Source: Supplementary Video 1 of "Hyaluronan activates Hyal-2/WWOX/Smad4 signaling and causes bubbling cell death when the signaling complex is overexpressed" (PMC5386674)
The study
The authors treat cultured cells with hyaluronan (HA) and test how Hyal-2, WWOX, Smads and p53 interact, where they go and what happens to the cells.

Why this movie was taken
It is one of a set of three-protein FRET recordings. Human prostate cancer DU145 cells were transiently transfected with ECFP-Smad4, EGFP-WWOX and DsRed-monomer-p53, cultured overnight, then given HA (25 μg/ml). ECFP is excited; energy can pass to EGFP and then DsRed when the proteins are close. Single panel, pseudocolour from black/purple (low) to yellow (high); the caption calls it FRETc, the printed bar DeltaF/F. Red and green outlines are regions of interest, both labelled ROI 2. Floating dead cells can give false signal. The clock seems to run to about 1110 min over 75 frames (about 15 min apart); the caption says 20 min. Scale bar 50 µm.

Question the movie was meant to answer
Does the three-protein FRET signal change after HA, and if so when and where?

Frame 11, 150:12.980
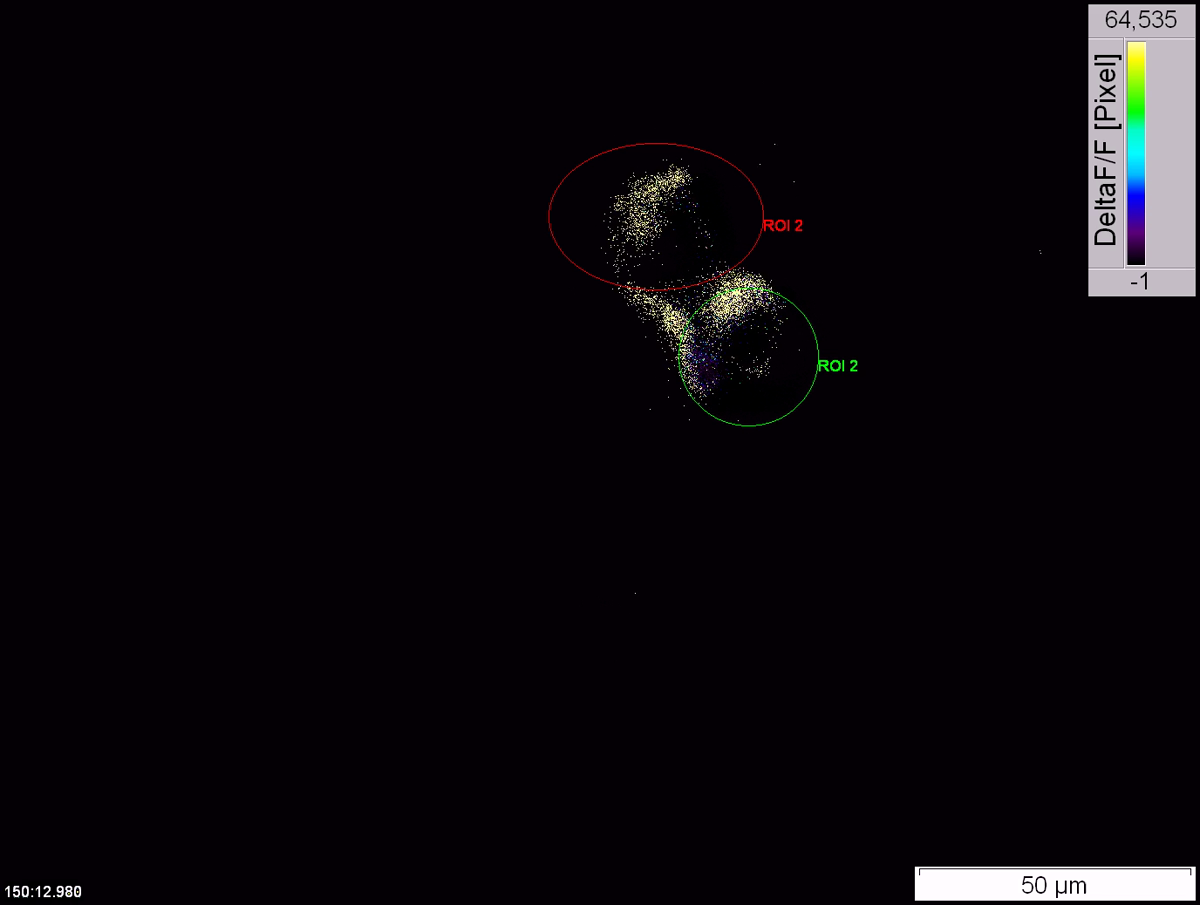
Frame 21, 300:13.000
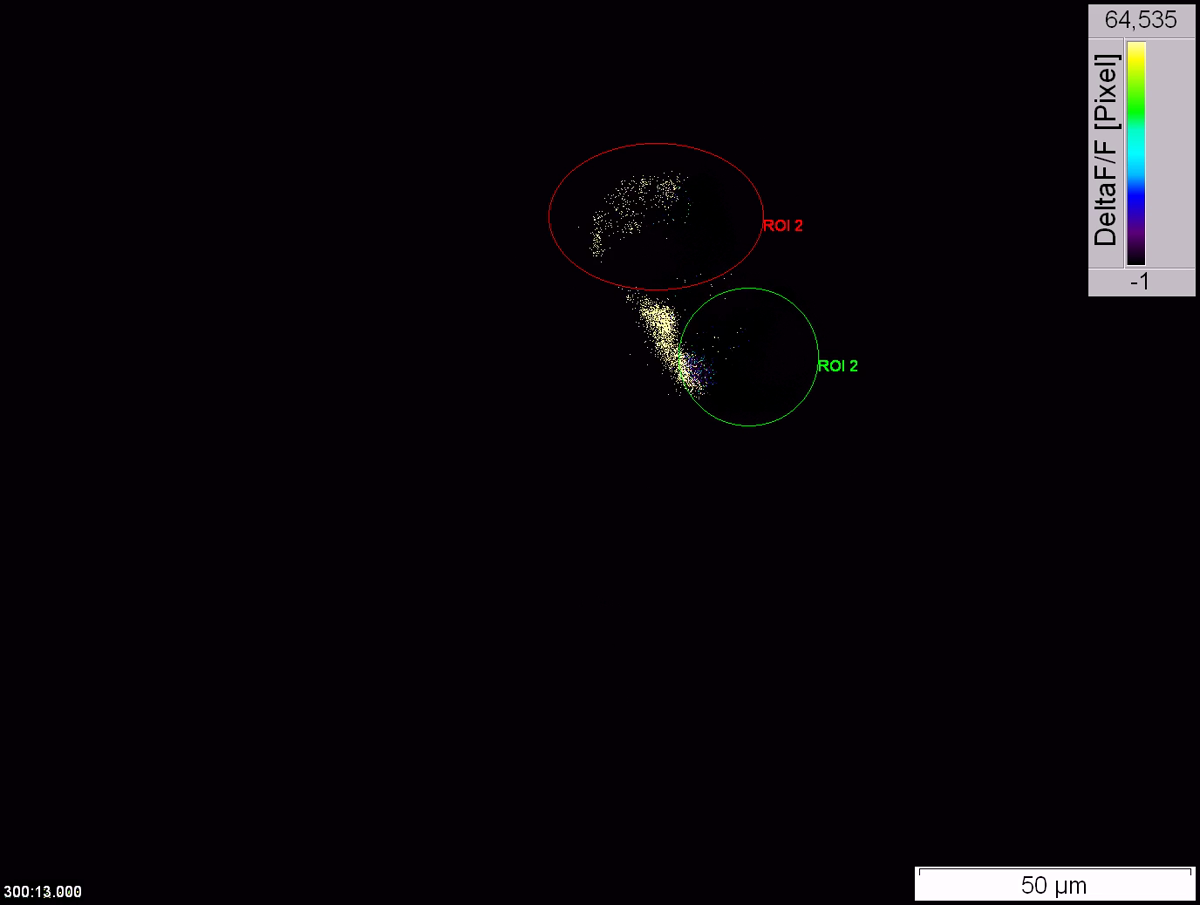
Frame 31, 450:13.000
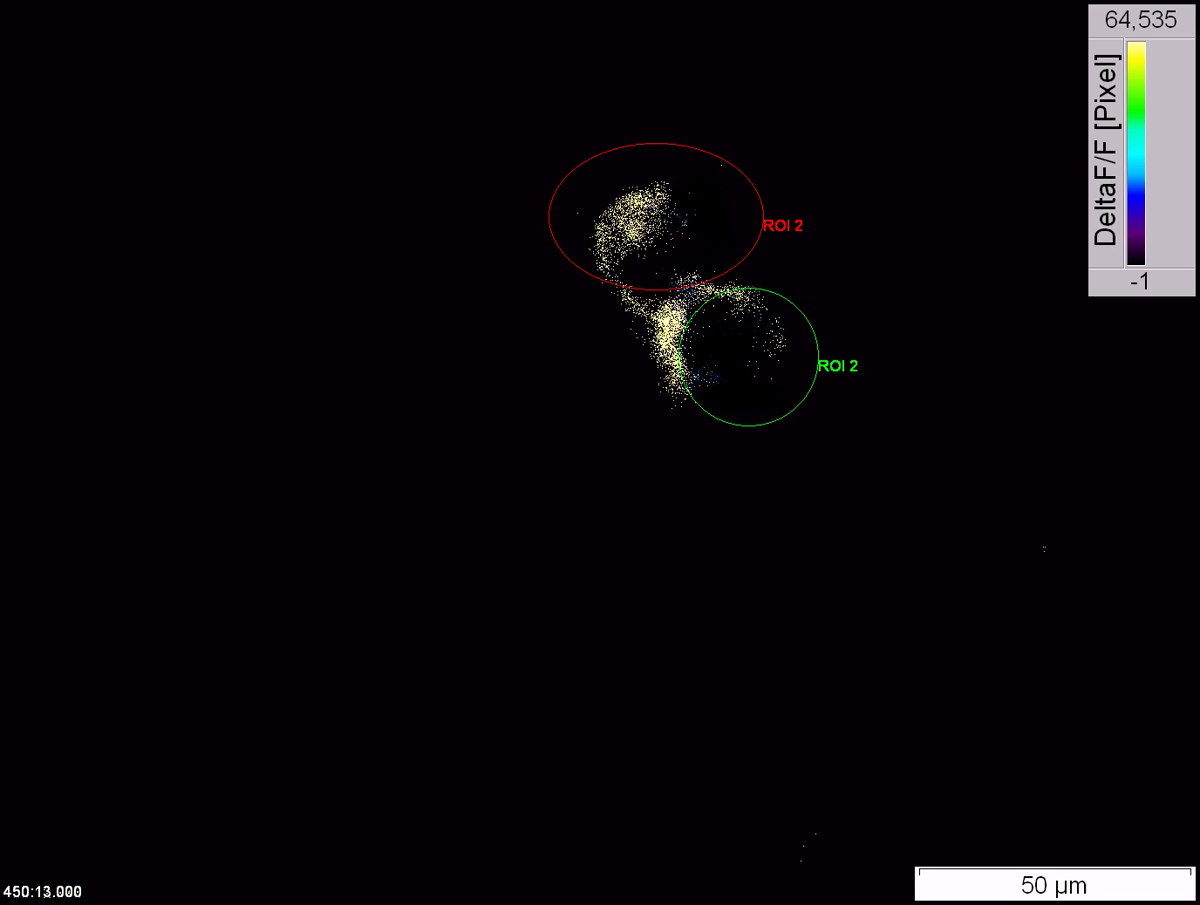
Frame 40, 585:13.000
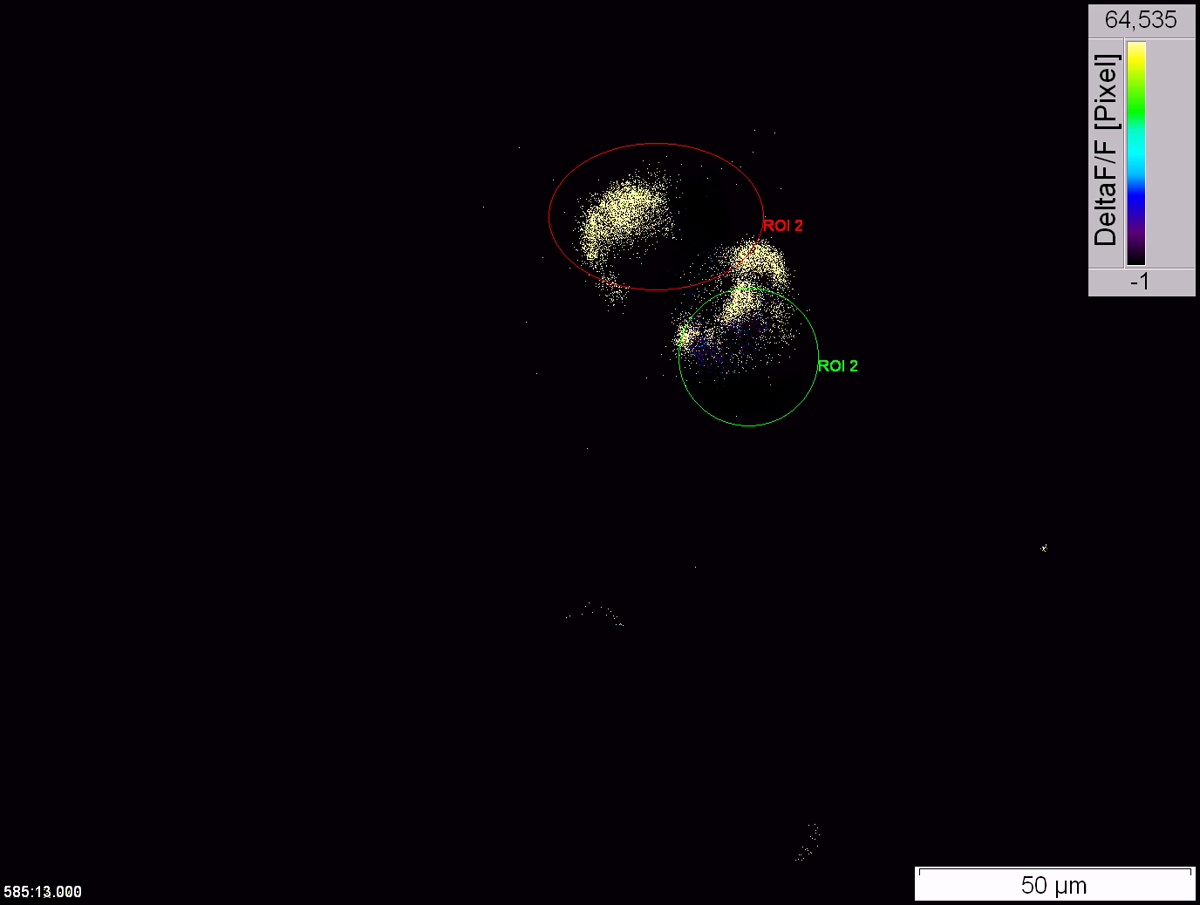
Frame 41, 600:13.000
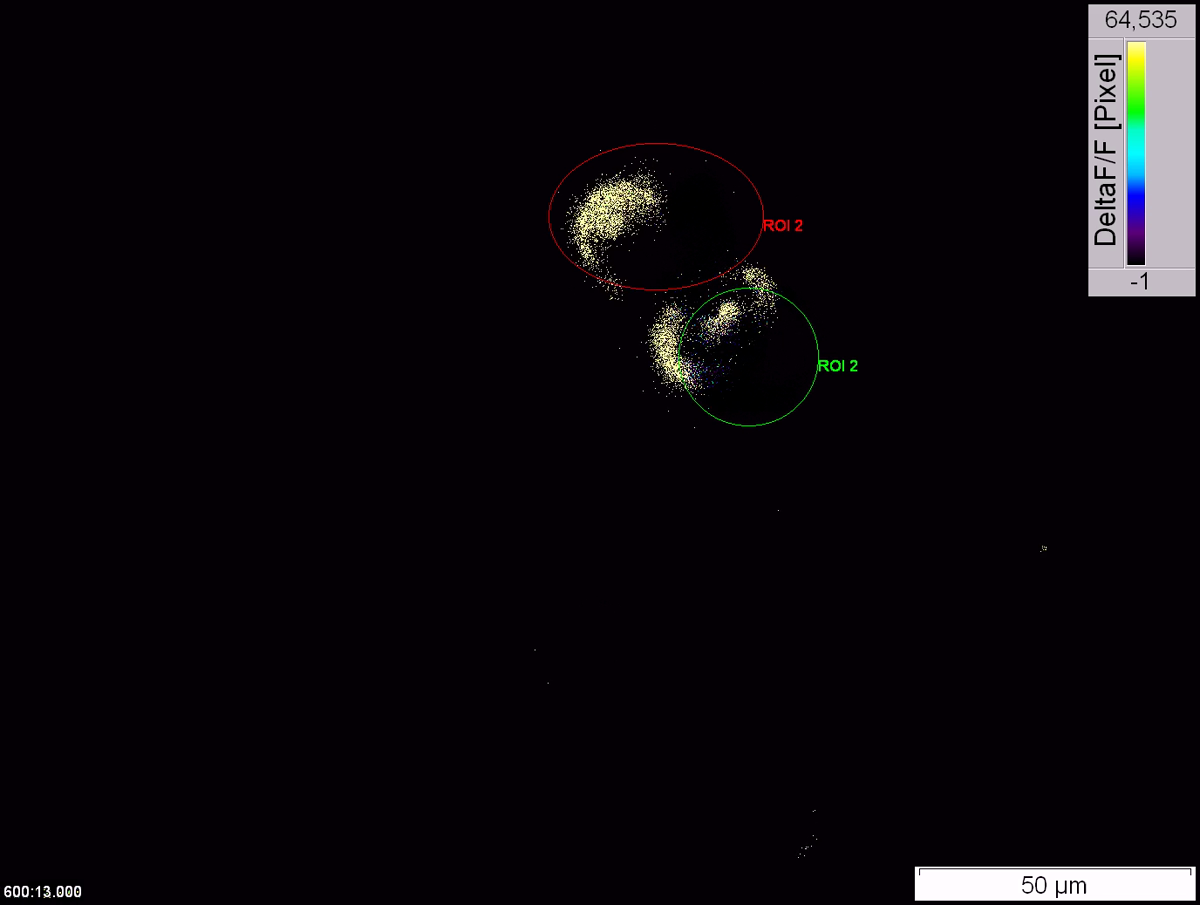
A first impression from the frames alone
The signal is nearly two-state, so the display may mark where the baseline was zero. Seen: signal pixels are almost all either at the top of the scale or at very low values, with few in between, and the bar runs from -1 to 64,535. Established knowledge: a ΔF/F of tens of thousands is not a plausible FRET change; it needs a baseline close to zero counts, and -1 means complete loss. Inference: top-of-scale pixels probably had no corrected FRET in the baseline frames, whereas low-value pixels had some at the start and still have some. If so, the low-value area in the round-region cell shows that Smad4, WWOX and p53 already gave corrected FRET there before 45 min, and a modest HA effect on those complexes would be invisible. Bright speckles inside the cell's starting area at 60 min could then be real new FRET or noise over zeroed pixels.

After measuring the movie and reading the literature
FRET movie divides by its own faint start
In this movie each pixel's "FRET" appears to be divided by its own value in the first three frames, so places with almost no starting signal go straight to maximum, and the size of the rise cannot be read as strength of protein binding, although some real rise remains likely.

First, what could not be tested: the raw corrected-FRET counts are not available, so literal zeros under bright pixels are inferred.

The two-state look is real. Reading colours back through the bar, 48% of signal pixels are near the top, 52% near the bottom, about 0.1% between. The first three frames suggest why. No pixel there exceeds 2,982, local values vary from about 600 to 1,800, yet their mean over the three frames is always near 1,000 and they are anticorrelated; frames 4-6 are not like that. This is the mark of dividing each pixel by its mean in frames 1-3, with "no change" stored as 1000. The bar then most likely reads -1 to 64.535, not tens of thousands, correcting the first reader.

The merged bright-field movie gives a second view. Where it shows red, pixels are saturated five times more often off the starting footprint than on it, in 2 of 2 cells, and at equal red the value is four to six times lower on the footprint. So the purple area in the round cell marks signal present before 45 min, as the first reader proposed; whether that was true FRET or bleed-through is untested.

Several results limit this. In frames 4-7 most saturated pixels lie within the footprint, and in the lower cell saturated pixels are mainly outside it in only 27 of 70 frames. Movement onto empty pixels therefore does not explain the first step. The merged movie also rises about tenfold between frames 4 and 6, so a real increase is likely, though that display flickers almost to nothing in single frames for unknown reasons; focus does not explain it.

The two-state display recurs in 3 of 3 other pseudocolour movies, the three-frame baseline in 2 of 3.

Figure 7A appears to be this normalised movie: same flat start, step and dips, r = 0.89, though my values are lower. A step after three flat bars occurs in 5 of 8 time courses, three of them negatives.

A later review by the group reads the curve as driver, gap and execution phases. Here the normalised late-to-early ratio is 3.5 and 1.4 in the two cells against 2.2 and 0.8 in merged red. The ratio looks inflated in both cells; the phases are not abolished in the upper one. With two cells in one recording and an uncertain reference, I give this 0.5.

The raw stack, replotted without division and tracked per cell, would decide.

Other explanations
1. A real rise in corrected FRET, inflated by the display. FOR: merged red sums 45k, 5k, 0.1k, 52k (frames 1-4), then 423k, 542k; upper-cell red also rises 2.2-fold from frames 4-12 to 36-69. AGAINST as sole cause: value at equal red depends on footprint. As a contributor: 0.75.
2. All-or-none FRET biology alone. AGAINST: dn-WWOX and free-fluorophore movies are two-state too. 0.03.
3. Compression or thresholding alone. AGAINST: bar hues survive; neither predicts a three-frame mean of 1,000. 0.03.
4. Poor focus in frames 1-3. A whole-frame score followed red (rho 0.72) but included red texture; red-free areas give -0.22 and -0.37, frame-to-frame -0.05 and -0.13. Not supported.
5. Crescent made by normalisation. AGAINST: merged red has the same crescent.

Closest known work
PMC5864757 (opened), nearest: the same group's review of this curve. Same data; read as driver phase, unexplained gap, execution phase; says background and bleed-through were corrected. I saw no division by early frames in the passages read. Left as new: the display is self-normalised, and the phase ratio depends on that.
PMC2612132 (opened): ΔF/F can bias amplitude through the denominator in voltage-dye imaging. Same principle, no FRET, not a near-zero baseline.
PMC9941493 (opened): low signal per pixel distorts pixel FRET. Same weakness, not ΔF/F.
PMC9518861 (abstract only): motion artefacts in activity imaging.
No published comment on this dataset found in my searches.

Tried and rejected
My first claim, that the late phase is largely an area effect, holds for 1 of 2 cells (98% versus 14% of excess outside the footprint), and a merged-red test then showed a real-looking rise in that cell; narrowed. Focus: not supported. Pixel-level constant/varying test: weak. First decode of other movies used wrong bar limits, redone. Merged red as absolute FRETc is not proven: it nearly vanishes in single frames (26, 39, 45, 72) while the main display does not, so either saturation hides dips or the merge is scaled per frame. When HA was added relative to frame 1 is not stated in the passages read.

